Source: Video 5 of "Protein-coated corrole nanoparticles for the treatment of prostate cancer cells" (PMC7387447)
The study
The authors make nanoparticles of a lipophilic gallium corrole, (2)Ga, coated with human serum albumin (HSA), add them to cultured human prostate cancer cells (DU-145 line), and examine how the corrole interacts with the cells and what it does to them.

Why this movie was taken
It is part of the work on the nanoparticles and lysosomes. Live DU-145 cells were incubated for 30 min with 150 nM LysoTracker green, a lysosome-specific fluorescent dye, washed three times, and then given 20 µM (2)Ga/HSA nanoparticles. Only the LysoTracker channel (green, excited at 488 nm) is shown here; the corrole's own red fluorescence in the same field is in a separate movie. Single panel, LSM700 confocal microscope, ×20 objective. The file has 4 frames; the printed clock runs from 00:00 to 30:00 minutes. A note to the companion movie indicates that t = 0 is before the nanoparticles were added. No scale bar is given, and no untreated control is shown in this file.

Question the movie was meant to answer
What happens, if anything, to the lysosomal dye signal in these cells over 30 min with the nanoparticles, and when?

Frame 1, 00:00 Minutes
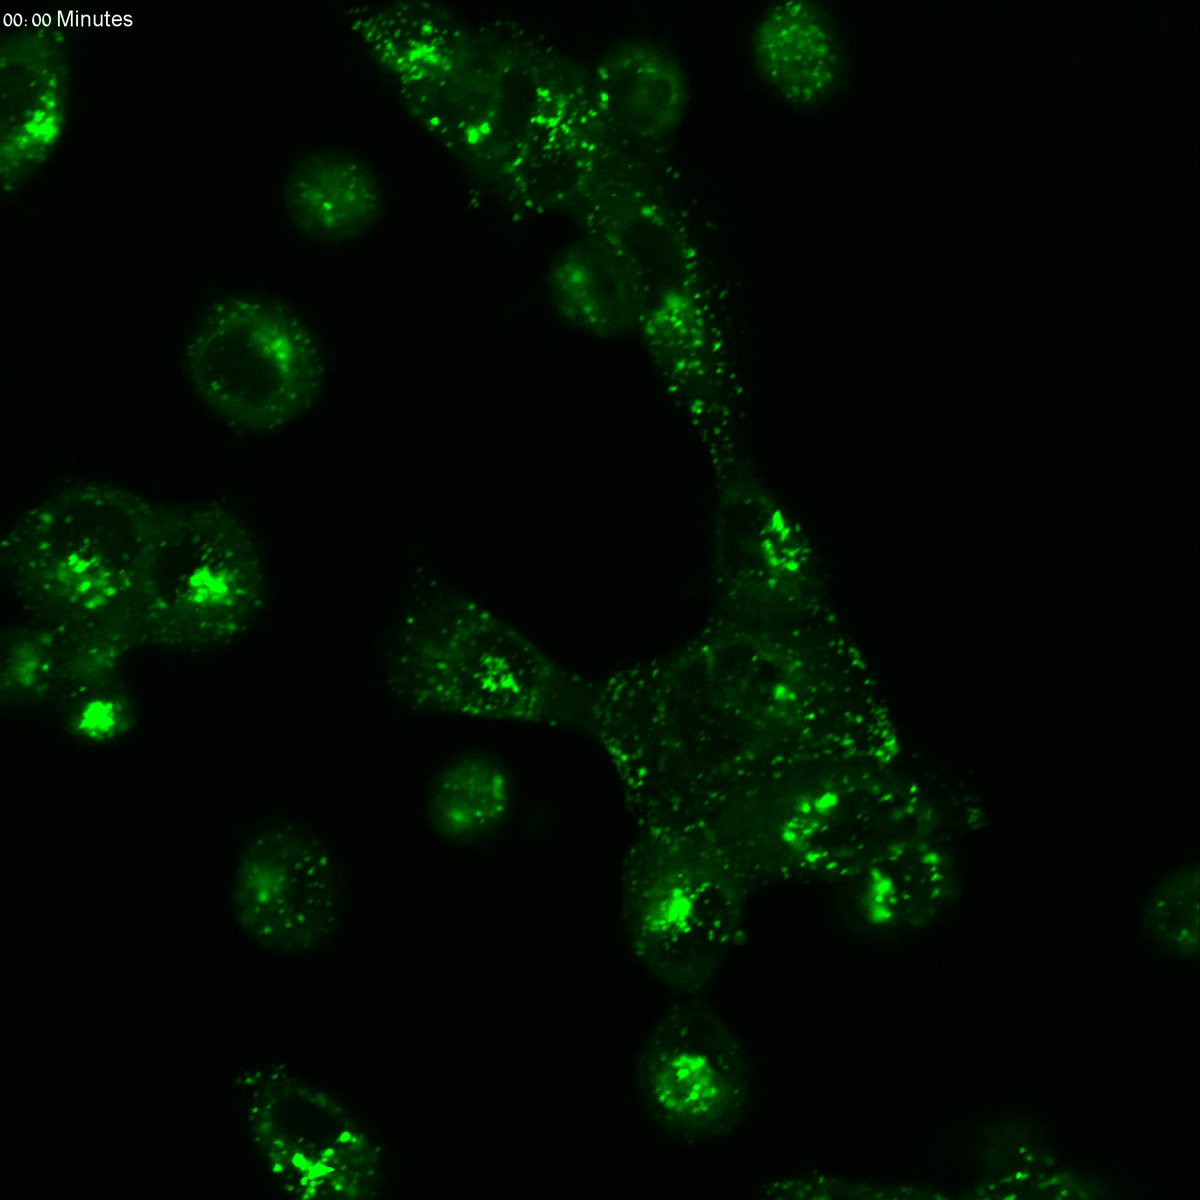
These DU-145 prostate cancer cells keep their lysosomes acidic with a proton-pumping V-ATPase. LysoTracker, a membrane-permeant weak base, becomes protonated inside them and is trapped, so its signal reports acidic compartments that are still sealed, late endosomes included, rather than lysosomal protein. Before the nanoparticles are added, the cells hold this gradient well: nearly every cell contains discrete bright puncta over a faint cytoplasmic haze, which is probably free dye, dye in other membranes and some out-of-focus light.

Many cells gather their brightest lysosomes into a cluster beside a dark, dye-excluding nucleus, as expected where dynein draws them toward the microtubule-organizing centre. In the spread, connected cells, smaller puncta also reach the cell margins, a distribution kinesin transport would maintain. Rounded cells among them, perhaps loosely attached, mitotic or unhealthy, look hazier, partly because they may sit above the focal plane.

The albumin-coated corrole will probably enter by endocytosis, a route that leads to lysosomes. The experiment asks whether its arrival disturbs them. Lost proton pumping or a leaking membrane would both release the dye and dim the puncta. So could bleaching or gradual dye loss after washing, and this file has no untreated control to separate them.

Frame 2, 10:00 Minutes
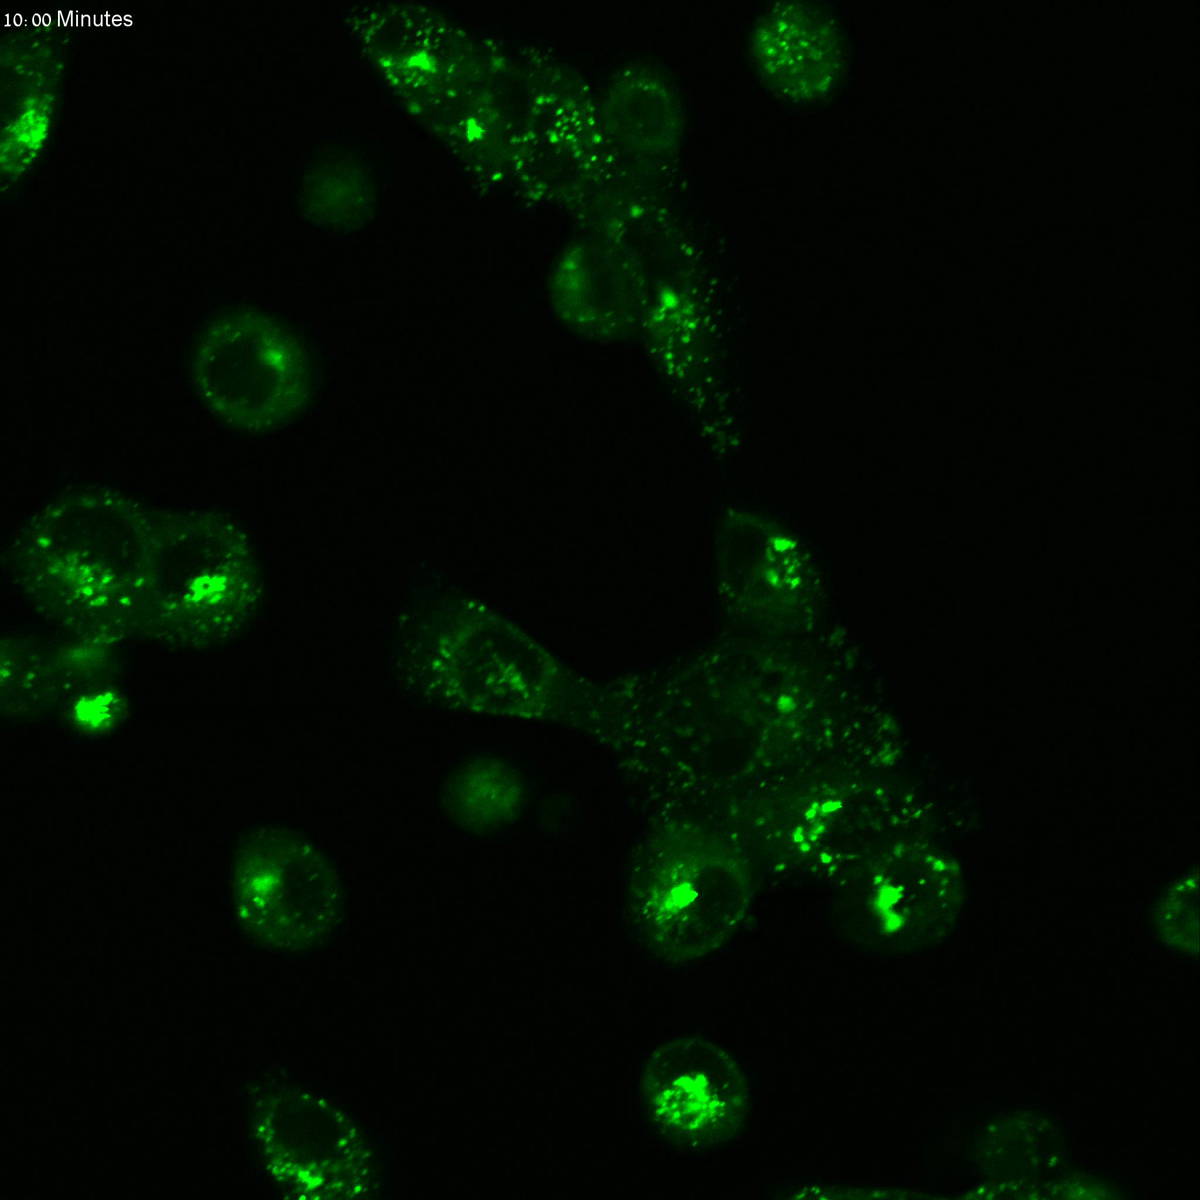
Ten minutes in, most cells still hold their lysosomal pH gradient, but the loss has begun. Bright clusters persist beside nearly every nucleus, while total puncta signal is about 18% lower and diffuse signal about 6% lower. The companion channel of this field shows cell-associated corrole fluorescence nearly doubling, partly over these clusters, so arriving corrole has not yet caused general deacidification or leakage.

The smaller peripheral lysosomes weaken most visibly: margin puncta in the spread cell are fewer and dimmer, while two neighbouring cells below it keep compact clusters. Inward transport by dynein could contribute, but nuclear outlines are also sharper, so a slightly higher focal plane may miss lysosomes near the substrate. That would also explain why a few rounded cells brighten. Two small round cells have lost most of their puncta and show mainly haze, through dye release or defocus; beside one, a faint bud has grown.

Cells are also losing contact. The tapered cell and the wedge-shaped cell below it now join only by a thin thread, though the latter still touches the spread cell. Elsewhere a teardrop-shaped cell has detached from its neighbour and rounded up. Actomyosin contraction or weakened adhesion is probable.

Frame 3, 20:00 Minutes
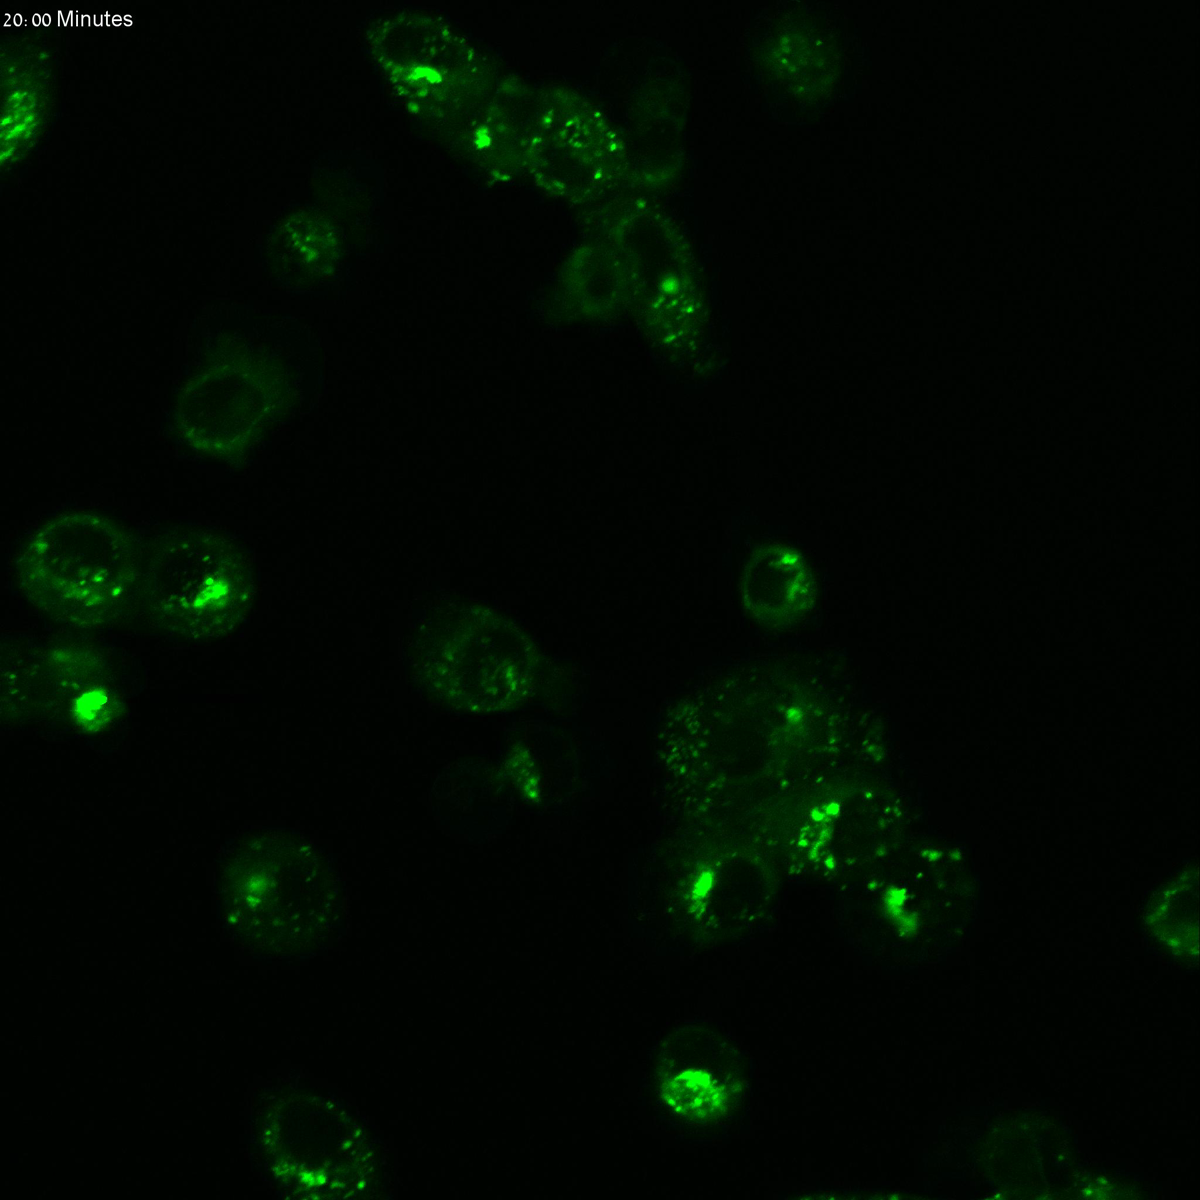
Contraction, blistering and dye loss now advance together. Puncta signal has fallen by about a third since ten minutes, to 56% of its starting value, and every cell followed is below its start. The loss is uneven: bright juxtanuclear clusters persist in many cells, so many lysosomes are still acidic and sealed. The diffuse signal falls nearly as much, so freed dye is not visibly collecting in the cytosol.

The wedge-shaped cell that linked the tapered cell to the spread group is now a small separate sphere. A second elongated cell has pulled its neck off the spread cell, whose lysosomes now crowd along the freed margin, probably carried in with the retracting edge. Actomyosin tension is probably pulling in weakly adherent edges.

Faint, puncta-free bulges now flank several cells, as when membrane lifts off its actin cortex. One isolated rounded cell has lost its bright patch and keeps a perinuclear ring beside a broad pale blister. One small hazy cell has become a narrow bright patch between two pale spheres; the other regains puncta beside a pale bulge, so its earlier haze was at least partly a matter of focus. Without a matched control, nanoparticles, handling and light cannot be separated.

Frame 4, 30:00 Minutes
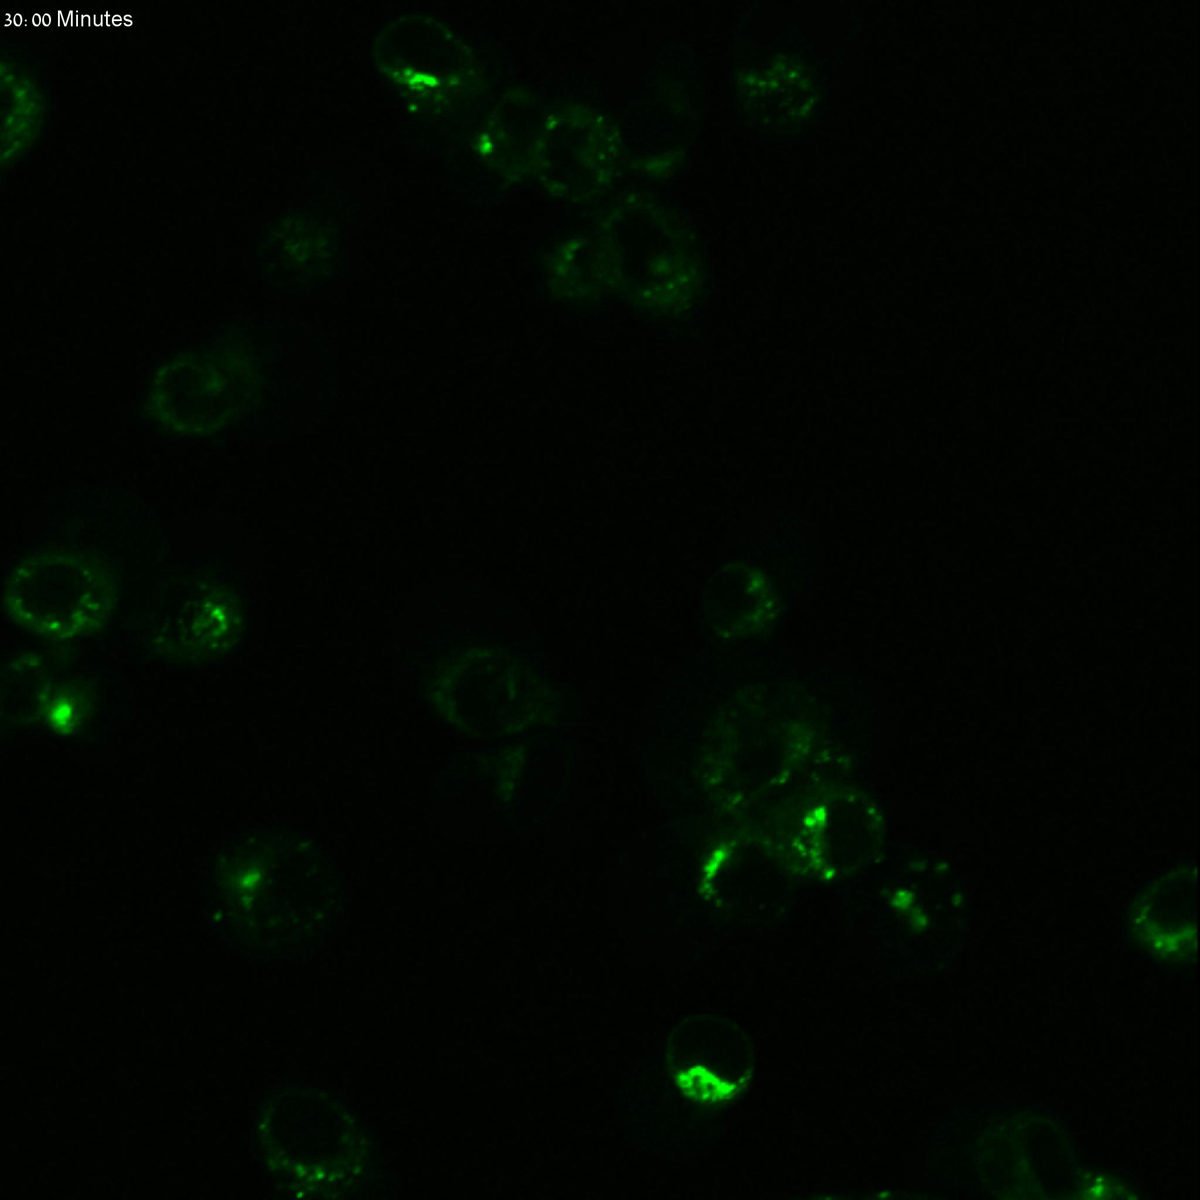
The cells' lysosomal dye loss deepens and is now nearly field-wide: puncta signal falls by a further half, to about a quarter of its starting value. In the neighbouring pair at the field's edge, juxtanuclear clusters shrink to a dim remnant with fine threads in one cell and scattered spots in the other. Collapse is incomplete: one small round cell keeps a bright crescent of lysosomes, and remnants persist in other cells.

Declining acidity or leaking membranes would fit. Corrole fluorescence in the companion channel is now strong around most nuclei, making a corrole effect plausible but not proven. Cytoplasmic haze fades too, so released dye may have left the cells. Losses accelerate from interval to interval and differ between cells, which equal bleaching per image fits poorly. Nuclear outlines stay distinct, so gross defocus is not the whole explanation, although cells rising off the substrate may contribute. Quenching by nearby corrole also remains possible.

Pale, lysosome-poor blisters now surround or flank many cells, including the spread cell and the crescent cell, suggesting extensive membrane detachment and injury. Contraction continues: the pair has separated, the tapered cell has rounded up, and the spread cell's lysosomes lie closer to its nucleus.

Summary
DU-145 cells acidify their lysosomes with V-ATPase, and the acid traps LysoTracker, so bright puncta report compartments that are both acidic and sealed. At 00:00 nearly all cells hold this dye, many in juxtanuclear clusters, while spread cells also keep puncta at their margins. By 10:00 clusters persist, but puncta signal is about 18% lower, peripheral puncta are weaker and contacts between cells are parting. At 20:00 retraction is widespread, pale blisters flank several cells, and puncta signal is down to 56% of its start. By 30:00 it is about 26%; diffuse signal has fallen too, and blisters surround or flank many cells.

Shape change and dye loss therefore develop together. The companion channel of this field shows corrole fluorescence in the cells rising from 10:00 and becoming strongly perinuclear by 30:00. Earlier work placed these corroles in ER and lysosomes after 24 hours (PMC6381154). Neither channel shows how they enter or that they cause the damage.

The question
The lysosomal signal falls in most cells but does not disappear. Decline is slight by 10:00, broad by 20:00 and deepest at 30:00. Total signal drops about 9%, 33% and 53% over successive intervals, so the main decline spans 10:00 to 30:00 and accelerates.

The cause is not settled. Lost acidity, membrane leakage, dye efflux, quenching by corrole, bleaching and focus could all lower the signal. Equal bleaching per image would not accelerate. Only an untreated LysoTracker control imaged identically, with z-stacks, could attribute the loss. In the paper's calcium movies, made with another dye and microscope, cells given albumin alone largely kept their outlines for ten minutes, which argues weakly against handling as the cause of rounding.

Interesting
First, retraction and the earliest dye loss both appear by 10:00, so ten-minute sampling cannot say which comes first. They may share a cause, such as calcium overload: in the paper's calcium movies, cells given the same dose show a steep indicator rise within about three minutes, unlike albumin alone. Confidence is moderate. Test with a red calcium indicator, actin reporters and galectin-3, which marks ruptured lysosomes, sampled every 30 seconds.

Second, lysosome-poor blisters spread from several cells at 20:00 to many at 30:00, suggesting that membrane detaches from the cortex. Confidence is fairly high that they are blisters, lower about cause. Pale blisters also appear in a phototoxicity movie of these nanoparticles, so imaging light could contribute. Test with transmitted light, annexin V and propidium iodide, with and without illumination.

Third, compact juxtanuclear clusters, including the round cell's crescent, often outlast scattered puncta. In other cells, peripheral lysosomes are less acidic (PMC12864862), so they may lose dye sooner; alternatively, detector saturation may hide early losses in clusters. Confidence is low. Test with ratiometric pH imaging in z-stacks while altering lysosome position.

